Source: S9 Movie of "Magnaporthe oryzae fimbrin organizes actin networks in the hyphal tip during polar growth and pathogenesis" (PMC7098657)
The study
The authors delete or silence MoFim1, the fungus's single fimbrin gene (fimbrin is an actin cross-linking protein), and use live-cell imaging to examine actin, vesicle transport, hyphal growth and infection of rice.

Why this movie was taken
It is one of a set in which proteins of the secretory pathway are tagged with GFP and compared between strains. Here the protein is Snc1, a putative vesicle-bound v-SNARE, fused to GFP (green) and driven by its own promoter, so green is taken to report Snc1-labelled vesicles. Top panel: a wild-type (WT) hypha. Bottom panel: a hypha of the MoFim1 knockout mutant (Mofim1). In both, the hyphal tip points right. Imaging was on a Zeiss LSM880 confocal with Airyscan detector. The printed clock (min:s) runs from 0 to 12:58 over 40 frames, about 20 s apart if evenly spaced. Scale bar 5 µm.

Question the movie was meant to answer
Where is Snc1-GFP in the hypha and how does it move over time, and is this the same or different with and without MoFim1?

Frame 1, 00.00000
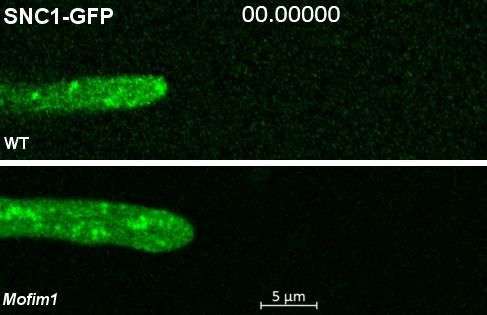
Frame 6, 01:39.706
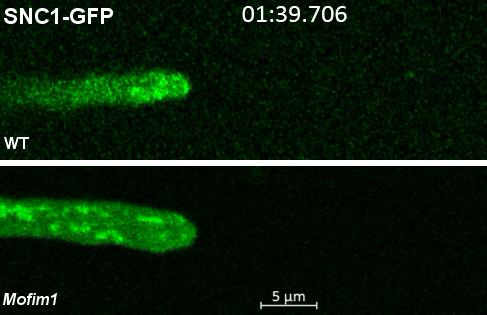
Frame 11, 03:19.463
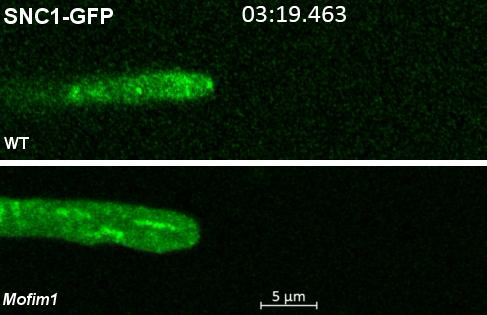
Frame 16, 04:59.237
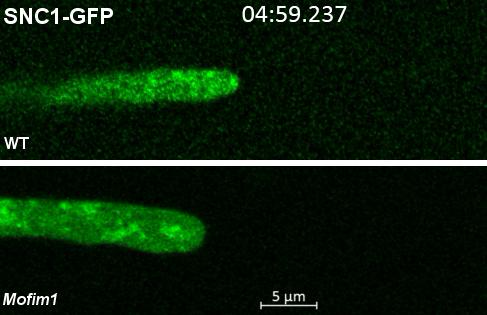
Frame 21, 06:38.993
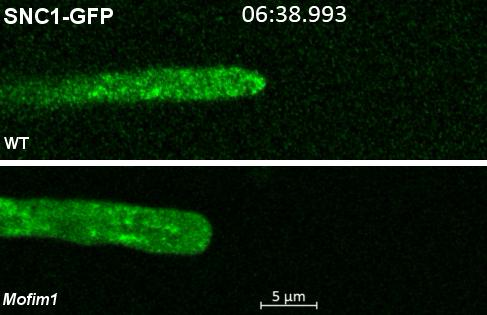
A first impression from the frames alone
The foremost Snc1 body goes from cluster to rod to open loop to compact body within about 100 s. Frames: an irregular cluster at 2:39 is a rod nearly 4 µm long at 3:19, branched at 3:39, an arc or partial loop around a less labelled centre at 3:59, and compact at 4:19. A loop is not expected of loose vesicles alone. Inference: it could be a tubular endosome or Golgi element that bends and collapses because scission is impaired, membrane wrapped round an unlabelled organelle, or vesicles on a curved actin bundle. Established: branched actin and its cross-linkers assist membrane scission at endocytic and endosomal sites in other cells, so loss of fimbrin could leave long tubules. Persistence of one body is assumed.

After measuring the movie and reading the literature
Snc1 cluster changes shape in fimbrin-less hypha
Once, in the single fimbrin-lacking rice blast hypha filmed, a cluster of the vesicle protein Snc1 near the tip stretched into a rod about 4 µm long, spread into arcs and became compact again within about 100 seconds; whether losing fimbrin has anything to do with it is untested.

The claim that loss of fimbrin leaves unsevered tubules cannot be tested here. There is no organelle marker, z-stack, continuity test, complemented Snc1 strain or speed-matched wild type. What can be said concerns one event in one mutant hypha.

Snc1 is a vesicle protein that cycles between the cell surface and internal sorting compartments. In the mutant hypha it sits partly in bright bodies behind the tip. The foremost is a 1.8 µm cluster in frame 9, a rod of about 3.9 µm in frame 11, branched in frame 12, two nested arcs in frame 13 and compact in frame 14. Frames are not repeated and the signal is not saturated. So the observation stands, with two corrections. No closed ring is robust: closure depends on threshold and smoothing. The series is not one-way: a rod was there in frames 6-7, and other bodies in this hypha form rods, arcs and crossbars.

That one body persists is assumed. Its summed signal stays within about 11% over frames 8-14, but it rose 54% between frames 7 and 8 and decayed after frame 16. Material may have joined, left or crossed the focal plane.

My inference, about 55%, is a flexible endosome or trans-Golgi compartment, or a tight cluster of vesicles and tubules. The nearest known case that I opened is in Neurospora: prevacuolar compartments of 1-3 µm look like rings, horseshoes or short tubes and change within seconds, without a fimbrin mutation, though they lie further back and carry Rab7. Aspergillus trans-Golgi bodies are normally fenestrated. Vesicles on a cable, or a plate turning through focus, remain open.

The wild-type hypha does not support a role for fimbrin. At the same threshold, elongated bodies were called in 12 of 40 mutant frames and 9 of 40 wild-type frames, though several wild-type calls may be merged apical signal. The wild type is noisier, thinner and six times faster, and a pasted mutant rod was recovered in at most about half of its frames. No other movie carries Snc1. In Aspergillus, fimbrin deletion spread a recycling cargo over the cell surface, a different outcome.

The paper reports subapical Snc1 aggregates and brackets them in Fig 8A, at times that skip this episode. I found no description of this behaviour for a Snc1 body in ten searches of open papers. What is left as new is small: one filmed episode with this label, this near the tip. It cautions that 'vesicle aggregates' may be remodelling organelles.

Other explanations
(1) Separate vesicles gathered on an actin or microtubule bundle, about 22%. For: beaded rod; signal changes between frames 7-8 and 11-12; cables persist in Mofim1. Against: return to one compact body with similar signal.

(2) A flat or cup-shaped body turning or moving through focus, about 13%. For: an edge-on plate looks like a rod; signal changes; pouches and curved plates are known. Against: branches in frame 12, nested arcs in frame 13. Needs z-stacks.

(3) Fimbrin-specific scission failure (the reader's proposal), about 7%. For: actin and FM4-64 defects in Mofim1. Against: the rod is compact again within about 60 s; WT also gives rod calls (9 of 40 frames v 12 of 40 at 1.35); no marker.

(4) Noise, saturation, splicing or display, under 3%.

(5) Membrane around an unlabelled organelle: a darker patch lies beside the body, but no ring closes robustly. Untested; not scored separately.

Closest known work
Nearest: PMC10124863 (opened), Neurospora prevacuolar compartments in hyphae without a fimbrin mutation. Same: micrometre-sized, ring/horseshoe/short-tube shapes that change within seconds, made of small vesicles or tubules. Differs: Rab7/V-ATPase markers, from about 25 µm behind the tip. Left as new: one such episode with a Snc1 label, within 5 µm of the apex, in a Magnaporthe fimbrin mutant.

PMC5880334 (opened), A. nidulans: fenestrated TGN; tip-region aggregated endosome when dynein fails; in fimAΔ the recycling cargo ChsB spreads over the plasma membrane, which is a different outcome from internal bodies.

PMC8303533 (opened), review: AoSnc1 spreads over the plasma membrane when Aoend4 is repressed. Also a different outcome.

PMC5663479 (opened): yeast Snc1 trapped in an enlarged Tlg1 compartment in recycling mutants; no rod-to-loop series in the passages read.

PMC13076854 (opened): GFP-MoSnc1 puncta fewer and smaller without MoNeo1.

PMC10252874 (opened): Snc1 review.

PMC12422587 (search opening only): fimbrin in A. nidulans endocytic patches.

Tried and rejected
Duplicates, splices, saturation: not found. Closed ring: rejected, as it depends on threshold and smoothing. Conserved signal as proof of one body: rejected, because of the 54% rise at frames 7-8 and later decay. Absence in WT as a control: rejected, because WT gives rod calls in 9 of 40 frames and a pasted rod is recovered in at most 19-21 of 40. Pattern correlation (0.37 mutant, 0.12 WT at one frame) not used, because of WT noise and growth. Other-marker rod counts say nothing on Snc1. A check returned nothing and was rerun lighter as a check.

